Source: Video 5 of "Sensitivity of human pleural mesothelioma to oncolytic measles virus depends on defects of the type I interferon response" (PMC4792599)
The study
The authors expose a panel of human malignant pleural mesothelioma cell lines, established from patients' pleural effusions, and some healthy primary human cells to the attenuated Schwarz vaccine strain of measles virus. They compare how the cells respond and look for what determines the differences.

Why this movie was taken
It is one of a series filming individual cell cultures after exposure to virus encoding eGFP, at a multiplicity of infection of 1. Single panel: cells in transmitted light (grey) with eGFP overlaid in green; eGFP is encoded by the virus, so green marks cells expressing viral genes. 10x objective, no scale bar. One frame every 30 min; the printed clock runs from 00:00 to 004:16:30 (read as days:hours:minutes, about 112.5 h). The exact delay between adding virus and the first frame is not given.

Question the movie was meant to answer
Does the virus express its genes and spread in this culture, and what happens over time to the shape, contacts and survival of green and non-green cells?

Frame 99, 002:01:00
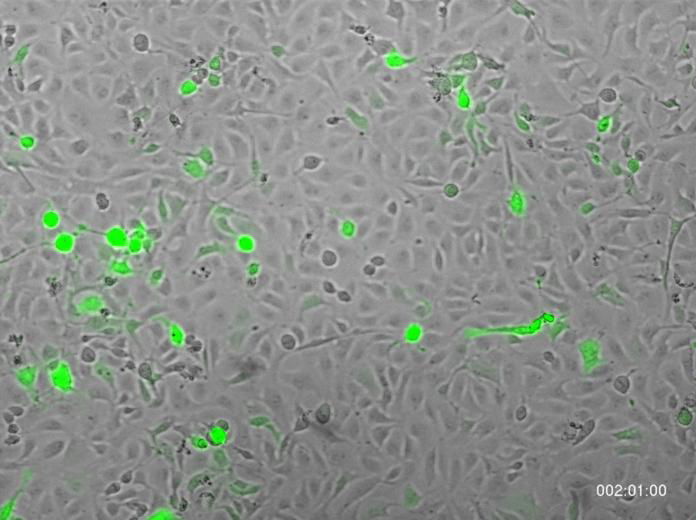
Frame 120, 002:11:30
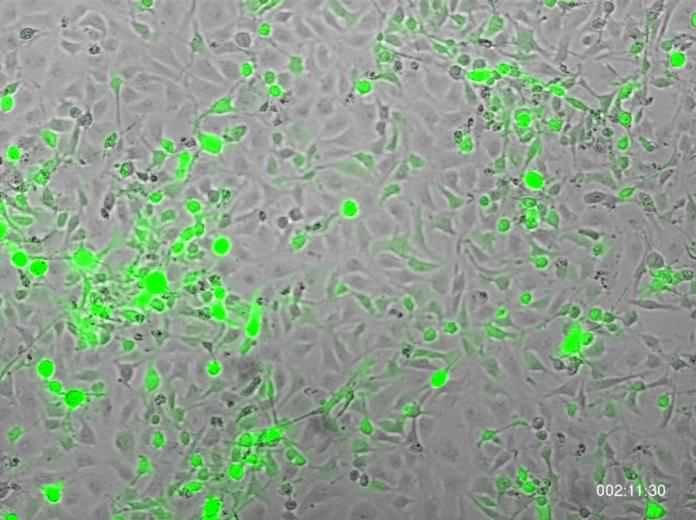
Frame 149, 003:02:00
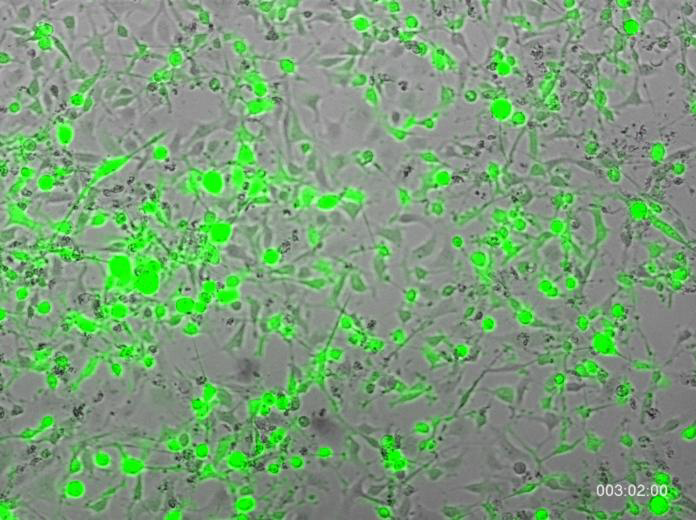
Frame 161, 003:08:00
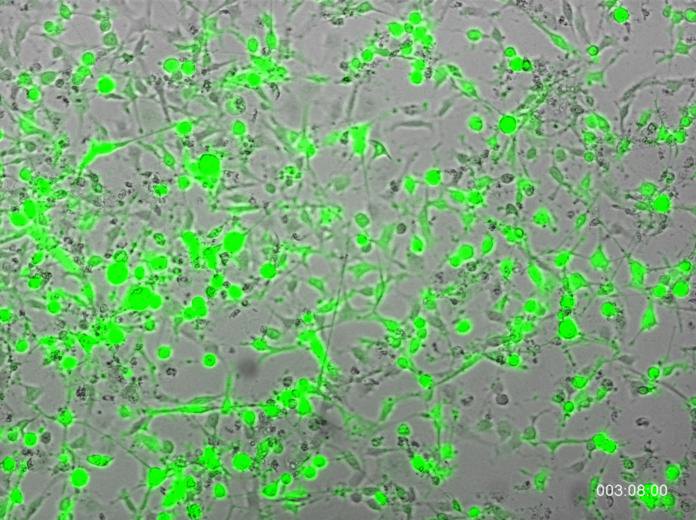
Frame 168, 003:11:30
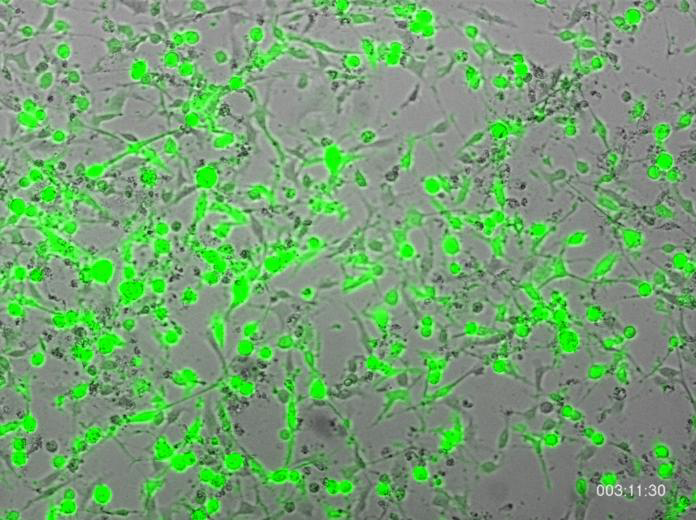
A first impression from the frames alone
A lone compact bright infected cell is replaced by a broad, diffuse star-shaped eGFP body in about 1.5 h. Seen: a small, intensely eGFP-positive cell sits alone among flat negative cells in frames 116 and 120. By frame 123 (002:13:00) the same place holds a wider, paler, star-shaped patch, and diffuse signal is still there at frame 129. Inference: the infected cell may have fused with several flat negative neighbours, diluting its eGFP into their cytoplasm. Spilled protein should disperse rather than persist for hours. Simple respreading of a rounded cell is the main alternative. The notes do not describe this event, and here the neighbours are negative, unlike in the crowded patches. It may be the cleanest place to test fusion. Identity across the sampled frames is inferred from position.

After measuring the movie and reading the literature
Rounded infected cell suddenly flattens and pales
One measles-infected tumour cell that had been round for about two hours flattened within half an hour into a paler patch about twice its area, then pulled back into an elongated cell, which looks more like one cell re-spreading than fusion with several neighbours, although fusion with a single neighbour could not be tested.

The decisive tests, nuclear count and loss of a neighbour's outline, cannot be run on this 10x, 30-min, compressed movie. The cause below is therefore inferred.

Seen: one isolated infected cell (N = 1) changes abruptly. It can be followed from frame 88 to 128. It brightens over hours, alternates between rounded and elongated shapes, is a tight sphere by frames 117-121, and between 121 and 122 becomes flat and fuzzy-edged. Green area goes from 364 to 748 px and settles at about 630-750; peak green falls from 254 to 154; summed green rises about 20%. The sum is not discriminating because the rounded cell is clipped.

The first reader inferred fusion with several neighbours. That does not fit: the body never exceeds about twice the round cell's area, and by frames 125-128 it is one compact elongated cell. The diffuse stage lasts 1-1.5 h. The same cell made a smaller change of the same sort at frames 109-110 (1.43-fold area). Three similar flattenings were seen in 2 of 4 other movies opened (s010, s007), while s005 gave 0 of 191 round-cell frames. s005 does show giant bodies: 24,632 px in bodies wider than 35 px at frame 130, against 0 here. Re-spreading of one cell is the best account, at about 62%.

Against it: the cell remains about 1.4-1.7 times larger than its pre-rounding spindle, its peak stays lower, and it shifts about 13 px in one frame, against about 3.5 px for the field, onto ground held by negative cells. Fusion with one neighbour keeps about 28%; failed division is a lesser rival.

A second event, one of four distinct objects flagged in this movie, resembles fusion more. At frames 73-76, near x 80, y 255, a patch without green beside a bright round cell reads green one frame later (mean 0.7 to 70) while the round cell dims, and by frame 76 there is a single body. A broad lamellipodium followed by the cell body would look the same, and the area later shrinks back towards its starting value.

The paper says syncytia formed in Videos 4, 6, 7 and 8 but not 5 and 9. If this file is Video 5, that agrees with the lack of giant bodies early on. Bodies wider than 25 px appear from frame 130, and some wider than 35 px at frame 150, but crowding and clipping prevent separating fusion from clumps. Figure 1 and Supplemental Figure 1 show population signals only. The event is real, ordinary in its likeliest reading, and not a clean test of fusion.

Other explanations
1. Fusion with ONE flat neighbour, about 28%. For: one-frame step, lasting larger area, displacement onto a neighbour's position, and one comparable event (1 of the 4 distinct objects flagged in this movie) at frames 73-76 near x 80, y 255: a region without green (mean 0.7) beside a bright round cell reads 70 in the next frame, the round cell's peak falls 250 to 200, and by f76 there is one body. That event also fits a broad lamellipodium into which the cell moves; its area falls back from 558 to about 310 px by f79-80, against 264 before. Against: no neighbour was seen to be lost, but this could not be tested.
2. Fusion with SEVERAL neighbours (first reader), about 2%. The body never exceeds about twice the round cell's area; in s005, a movie with giant bodies, 24,632 px lie in bodies wider than 35 px at f130, against 0 in the main movie.
3. Failed mitosis with re-spreading as one cell, about 6%. For: about 2 h round, no two daughters. Nuclei not visible.
4. Display or focus artefact, about 2%. The shape change is seen in red and blue channels, though green overlay darkens these too, so they are not independent. Clipping exaggerates the contrast.
Lysis: rejected, since the cell goes on moving and changing shape to f128.

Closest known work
Nearest: PMC4792599 (opened), same movies; syncytia scored present or absent per line. What is left as new is only one unlabelled single-cell shape event, of an ordinary kind.
PMC5609906 (opened in passages): measles vaccine strain in mesothelioma, fusion depends on a CD46 threshold; no single-cell time-lapse event in the passages.
PMC5142513 (opened in passages): time-lapse of viral eGFP passing between mesothelioma cells; differs in virus (herpes simplex) and route (tunnelling nanotubes).
PMC8066528 (opened in passages): measles-eGFP syncytia in Vero cells; no rounding/re-spreading event in the passages.
Rounding and re-spreading of adherent cells is established general knowledge; I opened no paper reporting this exact event.

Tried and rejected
Phase-correlation drift failed: near-zero shifts, probably locked on a fixed pattern; replaced by template matching. First event screen found 0 because it missed even the known case; the second recovers it, but it excludes large bodies and so is not a test for syncytia. Flagged events at (626,136) f131 and (507,259) f128 are not fusion-like on inspection. Round-cell diameter over time, as a volume test for fusion, gave no steady rise (medians 14.0, 14.5, 17.1, 12.2, 11.9, 13.1 px), from as few as 3-11 cells early; this does not support fusion but is too small to exclude it. Summed green cannot separate fusion from re-spreading because the rounded cell is clipped.

